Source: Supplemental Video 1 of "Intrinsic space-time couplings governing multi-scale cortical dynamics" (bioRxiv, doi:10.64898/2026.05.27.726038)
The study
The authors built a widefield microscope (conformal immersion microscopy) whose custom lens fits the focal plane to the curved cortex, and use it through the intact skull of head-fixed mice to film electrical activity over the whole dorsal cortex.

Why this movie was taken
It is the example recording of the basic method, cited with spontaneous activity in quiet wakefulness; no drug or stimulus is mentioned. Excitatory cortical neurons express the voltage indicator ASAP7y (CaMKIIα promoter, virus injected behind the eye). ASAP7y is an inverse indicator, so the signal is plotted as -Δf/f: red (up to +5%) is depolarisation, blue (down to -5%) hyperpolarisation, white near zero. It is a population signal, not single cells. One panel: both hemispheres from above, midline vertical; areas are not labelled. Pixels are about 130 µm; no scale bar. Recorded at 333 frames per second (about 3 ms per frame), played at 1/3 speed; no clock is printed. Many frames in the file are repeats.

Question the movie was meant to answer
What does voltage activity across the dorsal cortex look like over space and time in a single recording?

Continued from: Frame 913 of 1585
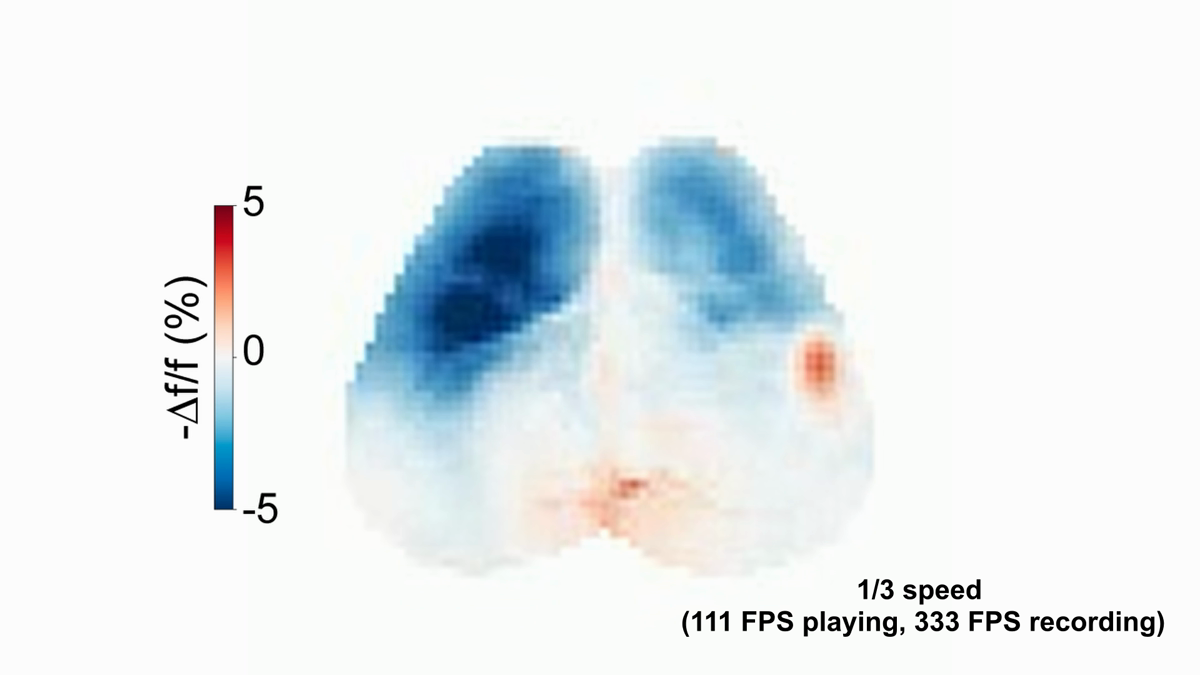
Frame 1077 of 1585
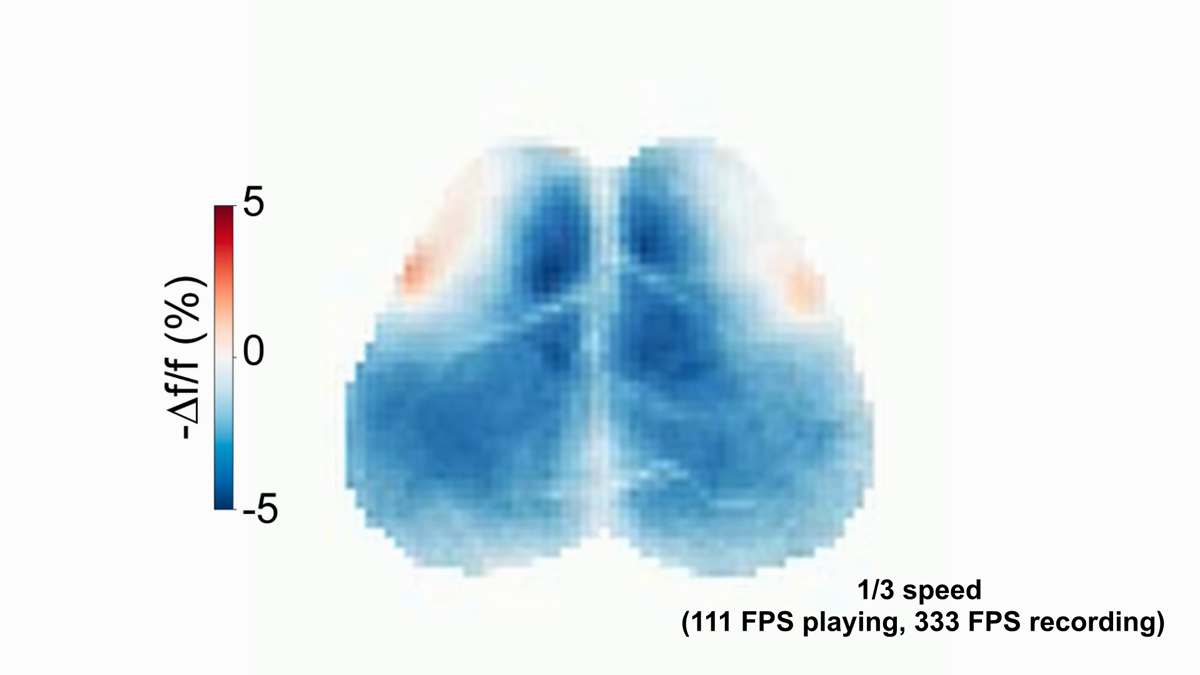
The sensorimotor cortex wakes from a lull into a violent alternation, and most of the dorsal cortex is now hyperpolarised behind it. For well over a second after the sensorimotor dip recovered, populations stayed mostly within 1-2% of baseline, with weak frontal flicker and a brief dip at the back, stronger in one hemisphere. Then lateral and motor cortex dipped to about -3% while posterior-medial cortex stayed slightly depolarised, and the limb or trunk patches dipped alone.

Motor cortex next surged to about 4-5% while the rest fell to about -2%; nearly everything then followed to -2 to -5%. Retrosplenial and medial cortex recovered first, and with frontal cortex still near -3 to -4% the motor, somatosensory and limb or trunk populations jumped to the 4-5% limit within about 40 ms, more broadly in one hemisphere, while retrosplenial cortex sat just below zero. This surge lasted under 0.1 s. Synchronous thalamic drive amplified by recurrent excitation, perhaps after release from inhibition, probably produced it.

Medial frontal, somatosensory, retrosplenial and visual areas have since collapsed to about -2 to -5%, while the anterolateral edges, probably mouth or face cortex, remain at about +1 to +2%. They may be a remnant of the surge or have their own input.

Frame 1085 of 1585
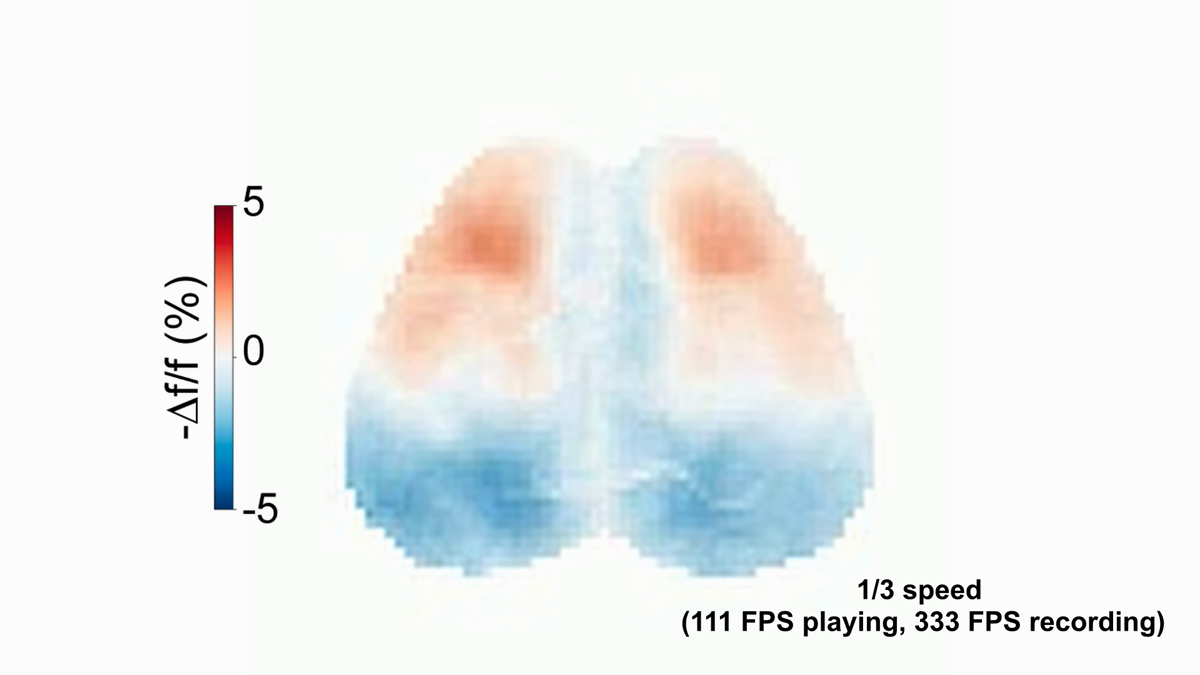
Sensorimotor cortex leaves the shared hyperpolarisation while posterior cortex stays down, so the two networks separate again, all within about 0.1 s. Lateral somatosensory populations next to the spared face region recover to near baseline first, while paired medial frontal and parietal-somatosensory cores remain near -4%. Frontal populations just lateral to those cores, probably motor cortex, then depolarise to about 2-3% in both hemispheres. Somatosensory cortex reaches about +1%, the medial strips ease to between 0 and -1%, and probable visual cortex lags at -2 to -3%.

The face-cortex edges, positive since the preceding surge, weaken as the motor patches emerge. They could be the tail of that surge or the seed of this upswing; known face-motor connections would allow the second, but motor thalamus could drive both hemispheres directly with area-specific delays. Waning inhibition may help. Recovery here runs broadly lateral to medial and front to back, so the medial lead I described earlier is not a fixed rule.

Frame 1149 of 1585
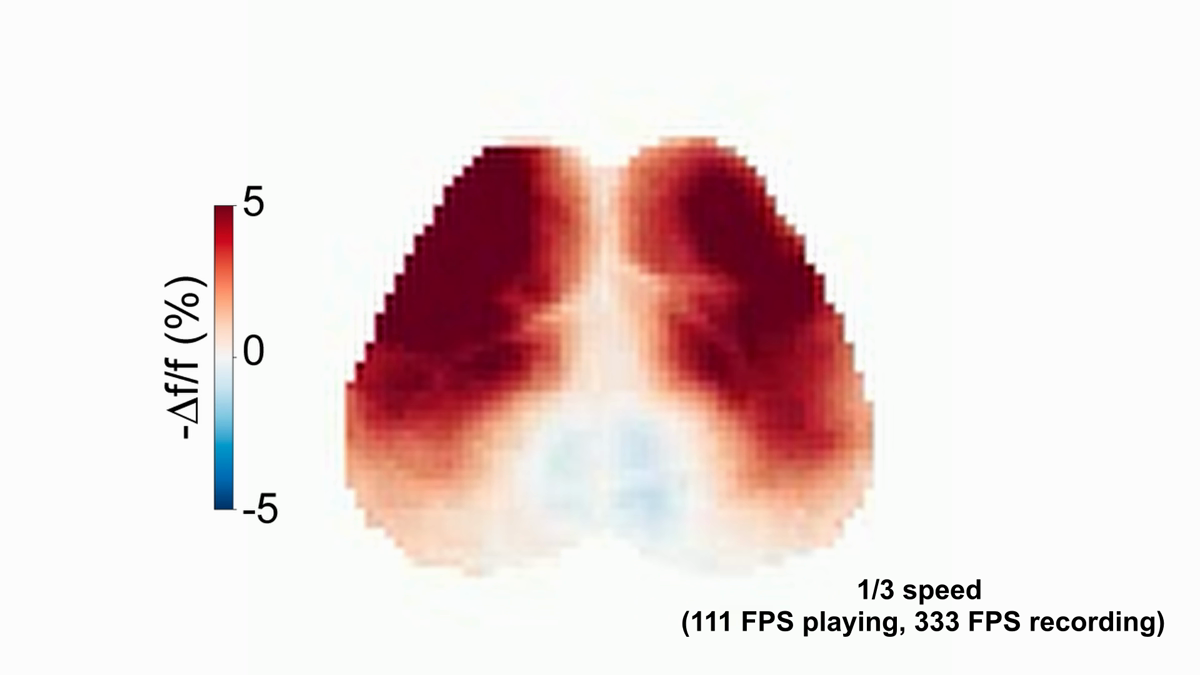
Sensorimotor cortex reaches its broadest depolarisation so far, as the climax of a run of alternating surges and troughs over about 0.9 s. The motor upswing first spreads into medial, parietal and then retrosplenial and visual cortex at 2-4%, before a shared trough of about -3%. Medial frontal strips and paired posterolateral patches recover first, and retrosplenial and visual populations rise to 3-4% while frontal cortex lags. Frontal cortex then answers: motor and face populations saturate in both hemispheres while posterior-medial cortex slips to about -1%.

A second trough of -2 to -3% is broken by a focal, one-sided depolarisation near the limb or trunk region. Limb or trunk, retrosplenial and medial populations next reach about 2% while lateral areas stay slightly hyperpolarised. Probable motor, face and somatosensory populations then surge again to the 5% limit, hiding the true peak. Visual cortex is only weakly depolarised, and retrosplenial cortex has already slipped just below baseline.

Twice, then, medial-posterior depolarisation precedes a frontal surge. Posterior activity may recruit frontal cortex through association fibres, but staggered thalamic drive, amplified by recurrent excitation, is equally possible. Movement could accompany the surges but is not shown; the retrosplenial reversal argues against a uniform brightness artefact.

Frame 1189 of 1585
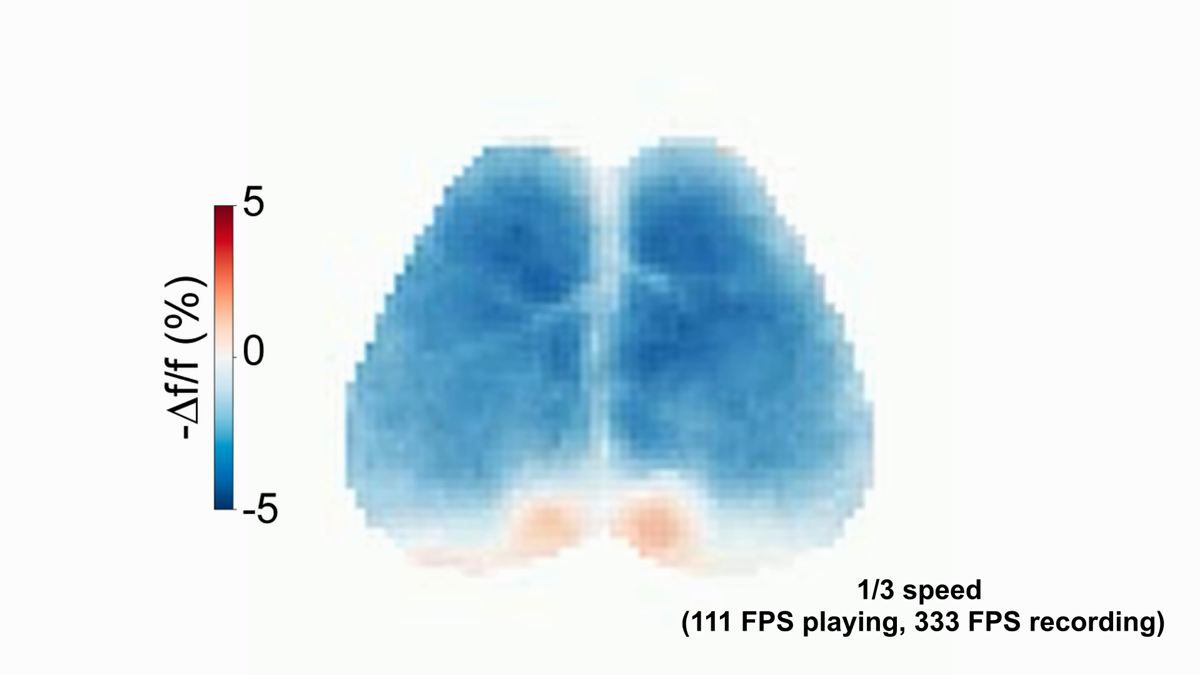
The cortex swings through two shared troughs with one upswing between them, and retrosplenial cortex turns early both ways. Its slip below baseline during the surge proves to be the front of the next hyperpolarisation: retrosplenial and medial visual populations reach about -2% while motor and face cortex still hold 2-3%, then nearly all areas fall, sparing one anterolateral edge. Retrosplenial cortex also returns to baseline first.

The following upswing is medial but lopsided. A probable limb or trunk core reaches about 4-5% in one hemisphere, its counterpart only 1-2%, before both hemispheres depolarise to 2-4%, except at their lateral edges. A local recurrent burst may have ignited early on one side, with callosal or thalamic input then recruiting the rest.

Most cortex now sits at -3 to -4%, probably through shared loss of excitation, with inhibition possible. Paired patches at the back, probably posterior retrosplenial or medial visual cortex, remain about 1% depolarised. They may be starting the next upswing or lagging the last; nearby venous sinuses could contribute.

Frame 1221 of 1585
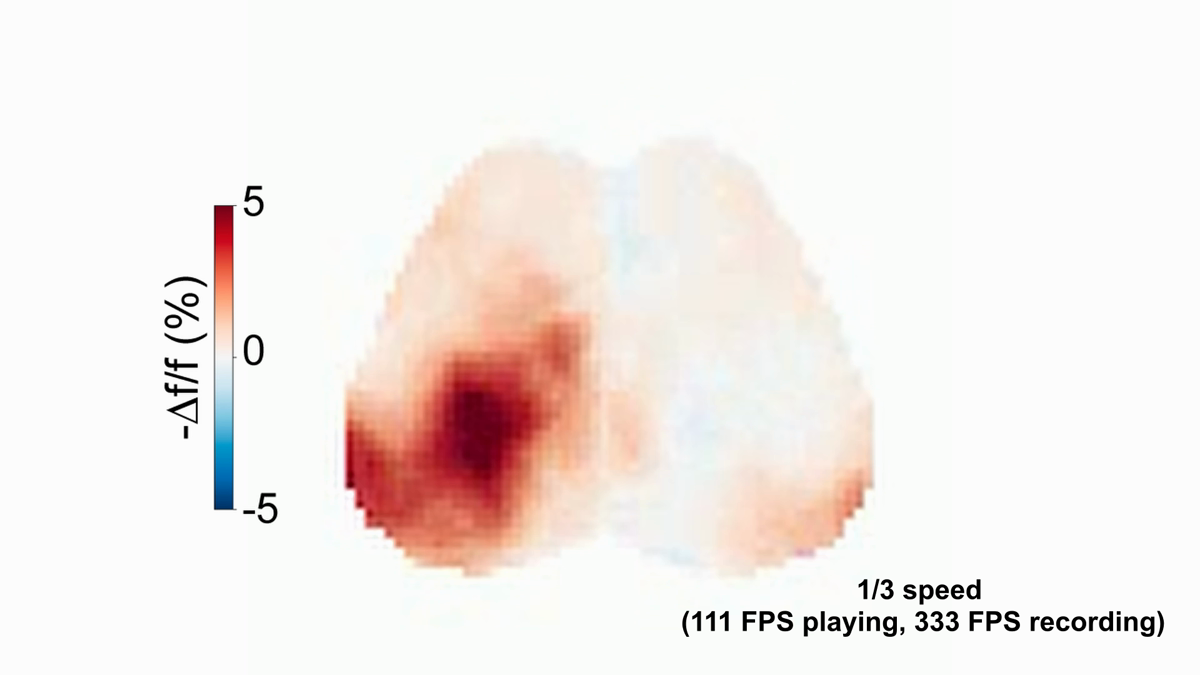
The paired posterior patches prove to be the start of the next upswing, answering the question I left open. Their depolarisation spreads forward through retrosplenial and medial cortex until medial and posterior populations reach 2-3%, while anterolateral cortex stays hyperpolarised. A probable limb-parietal core then lingers at 2-3% in one hemisphere before a weak shared dip.

Frontal and anterolateral populations, probably motor and face cortex, next surge bilaterally beyond the 5% scale limit, while posterior-medial cortex stays between baseline and about -2%. Within about 0.1 s the excitation shifts back: frontal cortex eases as paired limb or somatosensory cores saturate in both hemispheres, and now frontal cortex is near baseline. Only one hemisphere carries the excitation further, into a saturated parietal core with posterolateral cortex at 3-4%, opposite the side of the earlier lingering core. The other shows only 1-2% at its posterolateral edge.

This front-to-back order fits motor output recruiting sensory and then posterior circuits through association fibres, but staggered thalamic input would look the same. The final split is where symmetry fails: inhibition or synaptic fatigue could stop the opposite side, whose posterior cortex was already more hyperpolarised during the surge.

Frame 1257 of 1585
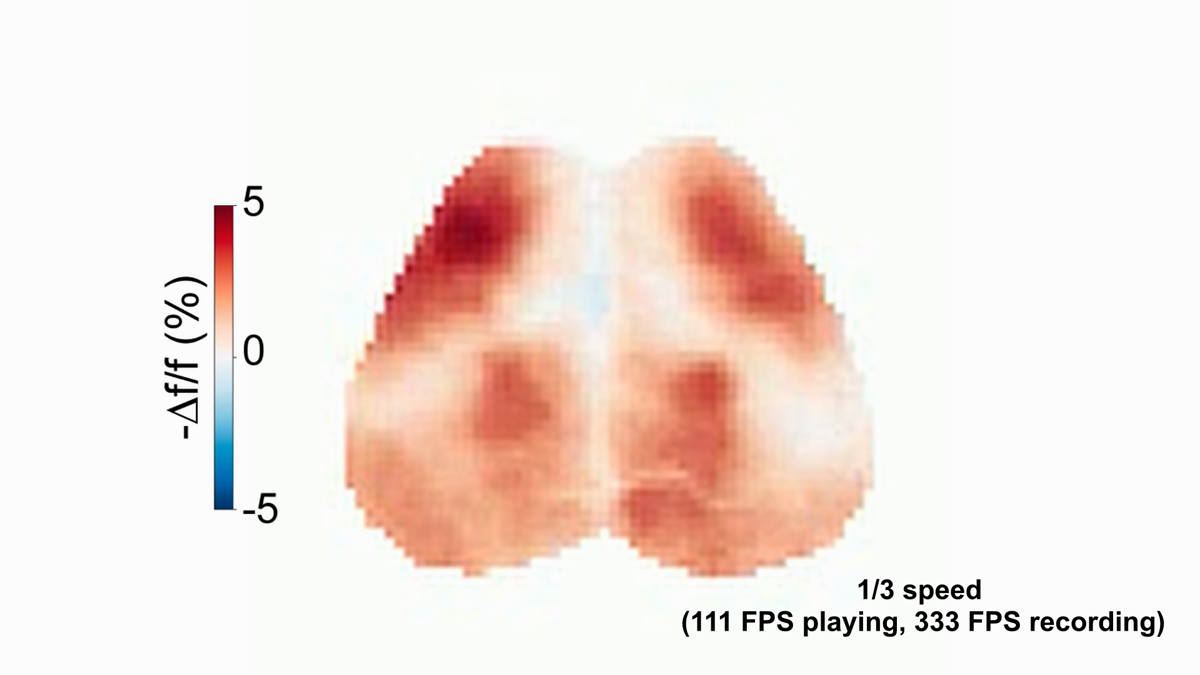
Both hemispheres swing through a deep shared trough into a strong frontal surge whose leading side switches within about 40 ms. The one-sided parietal core collapses, hyperpolarisation begins in lateral and limb or trunk regions, and nearly all cortex then sits at -2 to -4% for about 0.15 s. Small paired motor and lateral patches recover first, followed by medial frontal, limb or trunk and lateral populations at 2-3%, with medial posterior cortex still near -1%.

Probable motor, face and anterior somatosensory populations then saturate broadly in the hemisphere opposite the earlier core, while on the former core side only the frontolateral edge does. One sample later that pattern flips: the former core side saturates over about half its area, including limb or trunk and lateral cortex, and the first side retreats to frontal and lateral patches, though both remain strongly depolarised. Simple fatigue of the core side is therefore unlikely; the lag fits callosal recruitment of one hemisphere by the other, or thalamic drive arriving with different delays, with local inhibition shaping each side.

Medial frontal cortex is now near baseline, while anterolateral cortex holds 3-5% and paired parietal patches 2-3%. Medial posterior cortex reaches about 2% late, so its early turning was not a fixed rule.

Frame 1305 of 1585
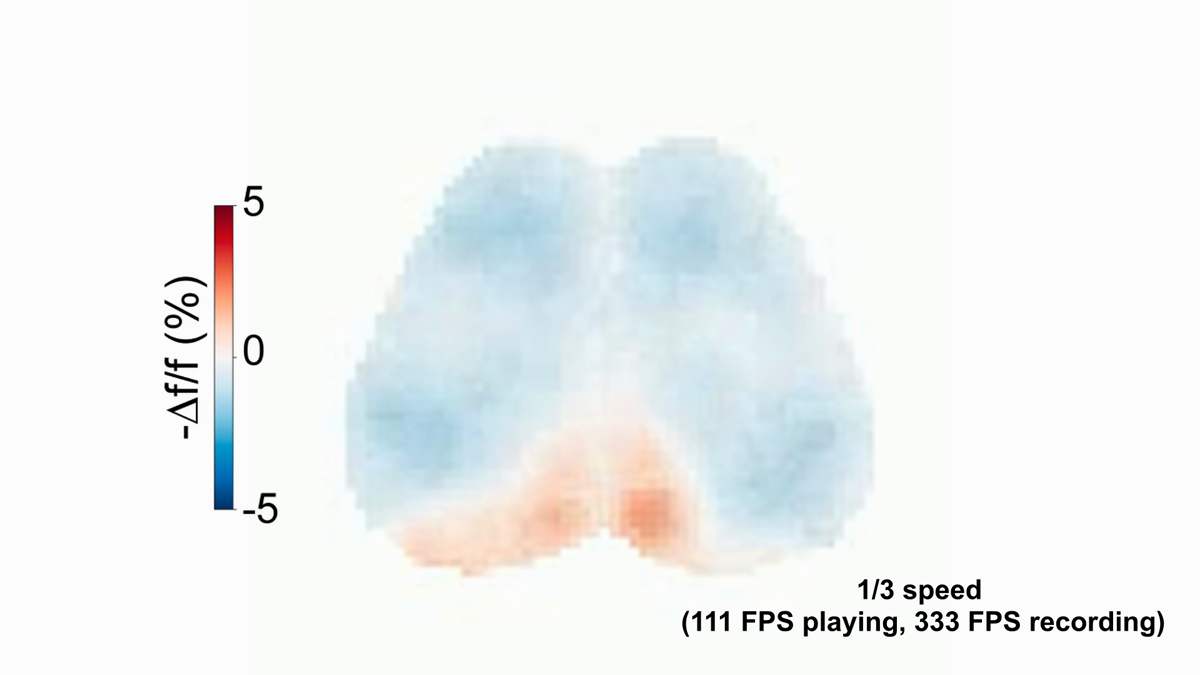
The cortex ends its frontal surge front first, falls into a shared trough, and then almost all of it fires up together in the strongest depolarisation of the recording so far. Medial frontal populations drop to about -1% while probable retrosplenial, parietal and medial visual cortex stay 1-3% depolarised, so the posterior network outlasts the frontal one. After a brief return to weak depolarisation, motor and lateral cortex dip again, and then nearly all areas fall, with medial and parietal cores near -4%. Lateral populations recover first.

Within about 40 ms the trough flips to a surge that saturates more than 60% of each hemisphere, taking in frontal, somatosensory and retrosplenial cortex together. The anterolateral edges and the back edge stay lower, and vessels remain visible, which argues against a uniform brightness artefact. Strong shared thalamic drive meeting cortex just released from hyperpolarisation, with recurrent and callosal amplification, probably produces it; a sudden movement or arousal event could trigger this but is not shown.

The surge fades to 2-3% within another 40 ms, and now most cortex is about 1% hyperpolarised while retrosplenial and posterior visual populations still hold 1-2%. These are the tail of the surge rather than a new upswing: the posterior network again lets go last.

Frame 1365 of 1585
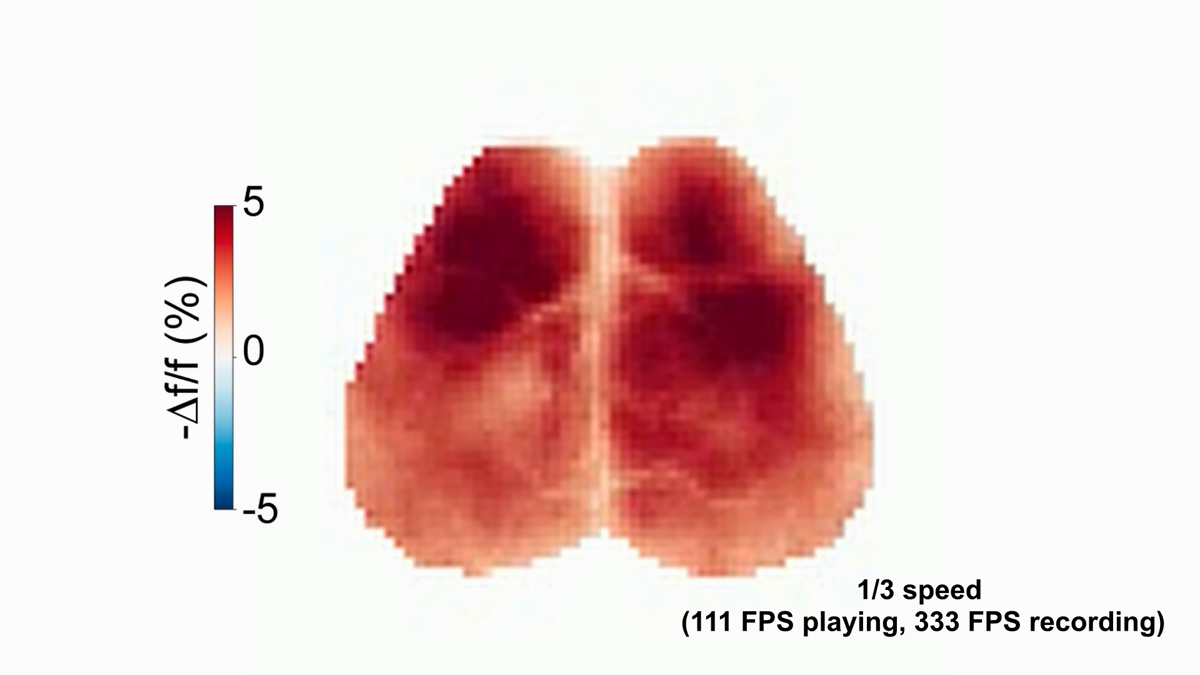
The cortex passes from the fading retrosplenial remnant through a backward-moving swing and a lopsided posterior surge, then depolarises almost everywhere again, all in about 0.8 s. The remnant decays and posterolateral cortex dips to about -2%. Compact, paired probable limb or trunk patches rise to about 2%, the depolarisation widens through parietal and medial cortex, and as the patches fade it appears in posterolateral and then far posterior cortex. This order suggests backward recruitment through association fibres, though staggered thalamic input could mimic it.

One posterolateral core then grows to the 5% limit in a single hemisphere, together with medial frontal cortex on both sides; frontal cortex keeps 3-4% for a moment longer while posterior cortex reverses first, most deeply on the core side. A trough of -2 to -3% lasts about 0.15 s.

Medial frontal, retrosplenial and visual populations recover to 3-4% first, and motor and anterior somatosensory populations then saturate about equally in both hemispheres, with visual cortex near 3%, unlike its weak response in earlier saturating surges that were confined to sensorimotor cortex. Strong shared thalamic drive with recurrent amplification probably recruits both networks, perhaps aided by release from inhibition. A parietal patch on the earlier core side stays lower, and vessels remain paler, arguing against a purely uniform brightness artefact.

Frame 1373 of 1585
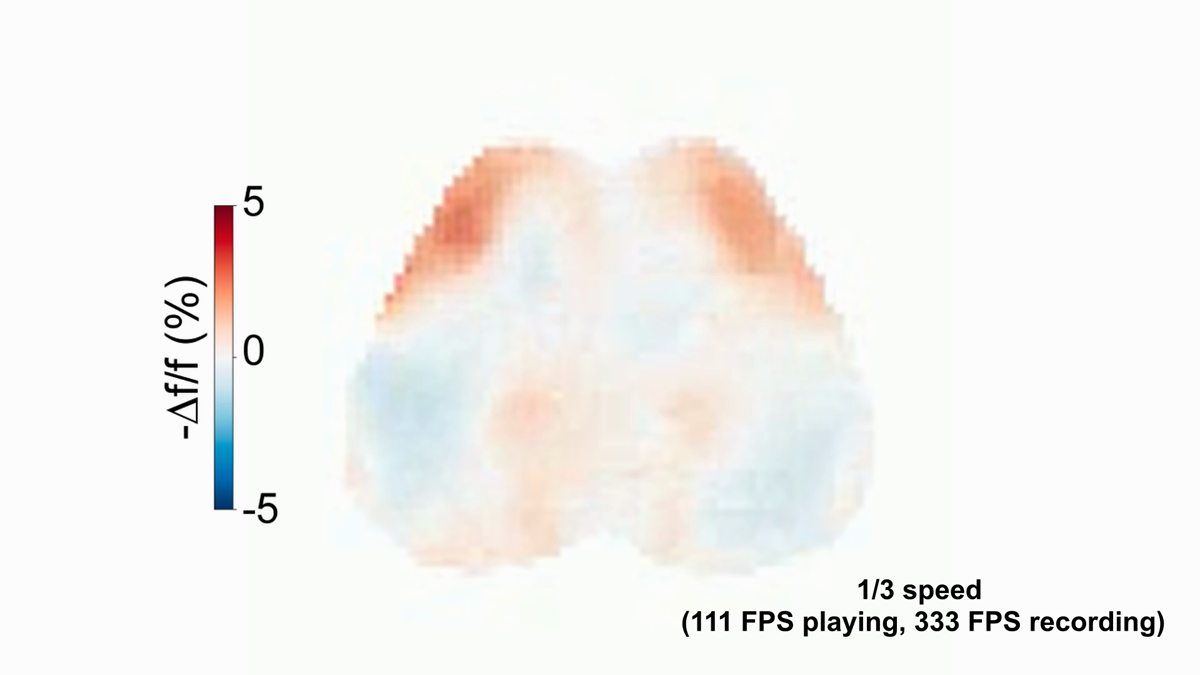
The cortex ends its near-global depolarisation area by area within about 0.1 s. Lateral, probably whisker or auditory, populations drop out first, close to baseline in both hemispheres while motor and face cortex still saturates. In one hemisphere saturation retreats to the frontolateral edge. Opposite, it grows backward into a saturated parietal-posterior core. Most areas then collapse to within about 1%, with lateral patches near -1%, leaving anterolateral cortex at 2-3% and paired parietal patches at about +1%.

This repeats the earlier surge ending, when face and parietal populations also outlasted medial frontal cortex, so they probably sustain excitation longer through recurrent circuits or their own thalamic input. The parietal core appears opposite the side that carried the preceding posterolateral core, as happened once before. Local inhibition could cause such alternation, but two cases are weak evidence, and an earlier surge recruited a former core side within about half a second. The early lateral exit probably reflects recruited inhibition or ended thalamic drive; the staggered offset argues against one uniform shutdown.

